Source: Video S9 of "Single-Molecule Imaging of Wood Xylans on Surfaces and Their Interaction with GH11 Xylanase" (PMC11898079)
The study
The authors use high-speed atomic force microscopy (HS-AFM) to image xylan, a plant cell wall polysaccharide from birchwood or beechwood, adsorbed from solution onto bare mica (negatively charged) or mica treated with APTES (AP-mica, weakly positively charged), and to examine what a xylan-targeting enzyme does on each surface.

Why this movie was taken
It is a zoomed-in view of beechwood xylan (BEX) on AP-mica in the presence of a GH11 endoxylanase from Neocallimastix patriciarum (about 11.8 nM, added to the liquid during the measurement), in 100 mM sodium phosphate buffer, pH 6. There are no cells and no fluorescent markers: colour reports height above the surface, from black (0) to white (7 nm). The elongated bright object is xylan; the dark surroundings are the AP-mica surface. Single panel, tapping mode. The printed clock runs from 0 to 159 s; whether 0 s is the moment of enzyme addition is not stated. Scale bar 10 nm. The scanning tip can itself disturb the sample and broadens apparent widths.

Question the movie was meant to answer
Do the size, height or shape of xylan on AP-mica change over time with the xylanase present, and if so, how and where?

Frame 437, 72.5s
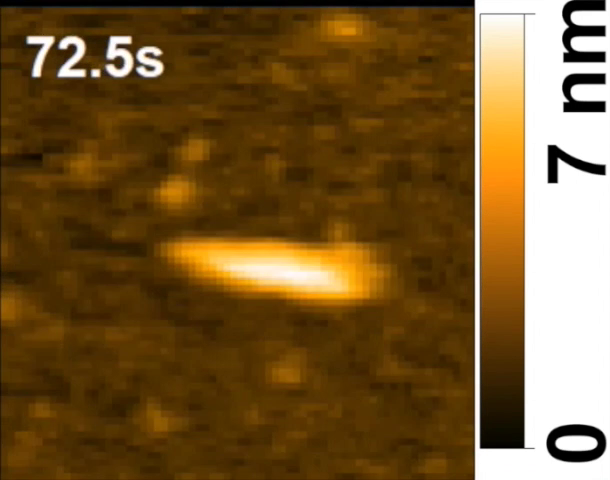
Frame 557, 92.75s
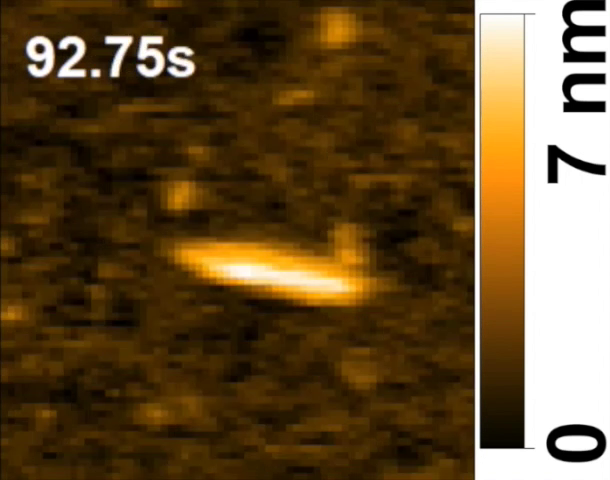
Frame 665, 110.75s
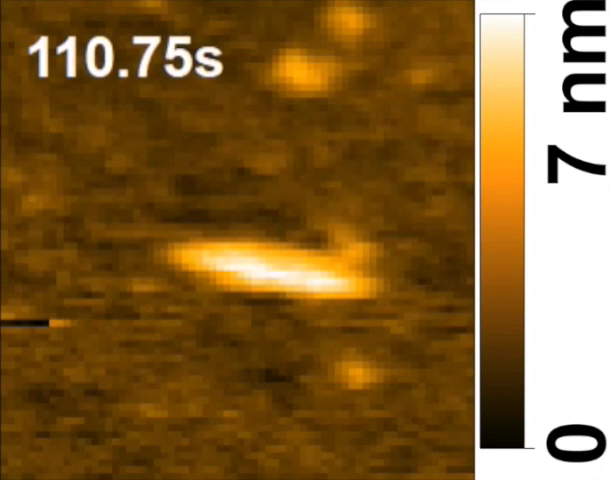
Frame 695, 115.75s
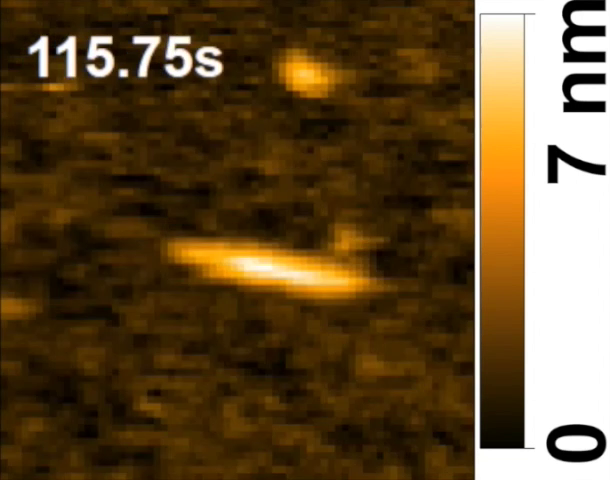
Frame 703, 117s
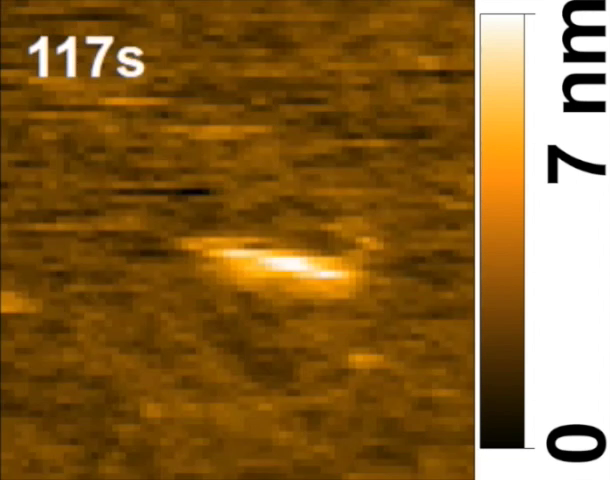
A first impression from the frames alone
A recurring arm at one site, resolved as an arch or hook when the aggregate looks slimmest. Frames: a low flank body from about 65 s becomes a connected arm at 76-79 s and 92.75-113 s. It is a slanted strand at 117.75 s, an arch at 127-133 s and a hook at 136.75 s. From 141.25 s it is a stub again, and by 159 s a low spot. The strand-like shape is clearest when the whole outline is narrow, so the earlier stubs may be the same curved strand blurred by a blunter tip contact. Inference: a chain bundle stays tethered to the aggregate and alternates between lying flat, looping back and standing proud. Such a loop could expose xylan to a GH11 cleft, but nothing here shows that the enzyme made it or sits on it.

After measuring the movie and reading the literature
Low side-feature on xylan rod, reshaped by tip
In one xylan rod, a low (about 1.3 nm) feature becomes persistent at one spot on its side just after the rod briefly appears to swing; it is seen as a blob, strand, arch and stub, part of this follows changes in the imaging tip, and whether it is an attached loop is untested.

The tests that would settle this cannot be run: trace against retrace, raw heights, a force series and inactive enzyme. Attachment, material and cause are therefore untested.

What is seen is one low feature on one rod. After f391 its site exceeds threshold in 213 of 283 kept frames, about 1.0-1.3 nm against about 0.1 nm at a control site on the same flank. In slimmer scans the peak is 0.32 nm in f201-389 and 1.1-1.4 nm afterwards. The reader's blob, strand, arch and stub are all visible.

The onset is less clean than I first wrote. In four kept frames at about 62 s the rod reads as swung by 10-22 degrees, then returns, and the feature is persistent within about 3 s. But the same zone was also raised around f60-110, when the rod looked wide, and only one swing was seen. The tip as trigger is inferred.

The reader's idea that stub and arch are one feature under blunter and sharper contact has good support at one switch: between f847 and f849 apparent rod width jumps from 5.4 to 11.6 nm and arch becomes stub. Dilating the arch reproduces two of three wide epochs well. In f701-843 an isolated speck shares the arm's slant, so some shape is tip imprint. Some difference remains: the f551-699 wide image fits an upright strand better, slim-scan saddles run 0.13 (n=6), 1.19 (n=19), 0.40 nm (n=22), and in f789-815 the speck does not share the arch.

The idea of a tethered bundle switching between flat, looped and raised is not supported. Median height varies little, and in f759-843 the side facing the rod is mostly lower than an isolated speck's own flank. A separate body touching the rod remains a serious rival (30%).

At 1.3 nm the feature is below two single-chain heights and the 3.2 nm xylanase, so a resting enzyme is unlikely. One thin flank strand appears without enzyme in S12, and a bump in S8; the arch was in none of the five opened movies as sampled.

The paper's Fig. 3d shows an unlabelled hook; the text does not discuss it. Above-threshold volume also rises from about 789 to 1,322 cubic nm between f801-839 and f881-919, so tip geometry affects apparent size. Best reading: a low xylan tail or fragment, about 48%. Limited interest.

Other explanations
(1) A separate small body (APTES oligomer, loose fragment, debris) beside the rod: about 30%. For: saddle 0.13 nm (n=6) and 0.15 nm (n=10); no tether in arch scans; APTES oligomers 1-1.5 nm high are reported. Against: saddle 1.19 nm in f551-699 (n=19); stays at one rod site; reported oligomers are about 10 nm wide.
(2) Slanted strand or arch mostly a tip imprint of a small dot: about 13%. For: in f701-843 arm and speck share a slant (25 vs 29 deg; 22 vs 23 deg); patch correlation 0.80 [0.57-0.85], 0.51 after removing a round spot; residual also 0.53 (f759-787), 0.56 (f817-843), 0.47 (f849-955). Against: residual 0.06 in f789-815 (n=14), where the WNW limb exceeds the speck (z 3.2-4.8 at 2-4 pixels); in f551-699 arm 33 deg and speck -11 deg.
(3) A tethered loop alternating between flat, looped and raised: about 5%. For: shape differs between epochs at similar width. Against: median height varies only 0.8-1.3 nm, and the last switch coincides with the width jump.
(4) Resting xylanase: about 2%. Against: 1.3 nm versus 3.2 nm reported on bare mica. A moving enzyme was not tested.

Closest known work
Nearest: PMC11898079 (source, opened). Same rod and an unlabelled hook in Fig. 3d, plus tip-moved chain segments on mica. Left as new: the time course of this one feature, its timing relative to one rod swing, and the tip-dependence of its shape.
PMC4828794 (opened, passages): AFM of microfibrils peeled from cellulose by an exo-cellulase; a strand leaving a polysaccharide body, but another polymer and enzyme, and peaks 11-24 nm high.
PMC11170953 (opened, passages): the same enzyme on xylan films in HS-AFM; xylan is easily distorted by the tip; no rods or arms.
PMC4882144 (opened, passages): image features as broadened replicas of sample or tip; method only.
PMC9813222, PMC7496922: search abstracts only, not opened.
Four searches showed no report of an arm or loop on a xylan assembly; this is a limited search.

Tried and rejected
Noise: rejected by the same-flank control zone. One fixed arch plus tip broadening: dilating the slim arch with a parabolic tip gives box correlation 0.96 (f391-549 wide), 0.94 (f849-955 wide; f845 group), 0.86 (f551-699 wide, where the upright strand gives 0.95). This mostly favours the fixed-arch idea in 2 of 3 targets and counts against my claim of real reshaping there; body widths matched only approximately. Whole-image double tip: no arch beside the lower speck in f785-811, though a slant imprint remains. The speck moves slightly and is low in f551-699 (0.8 nm), so it is an imperfect tip reference. Contour length was not measured. Not possible here: trace versus retrace, raw heights, force series, inactive enzyme.

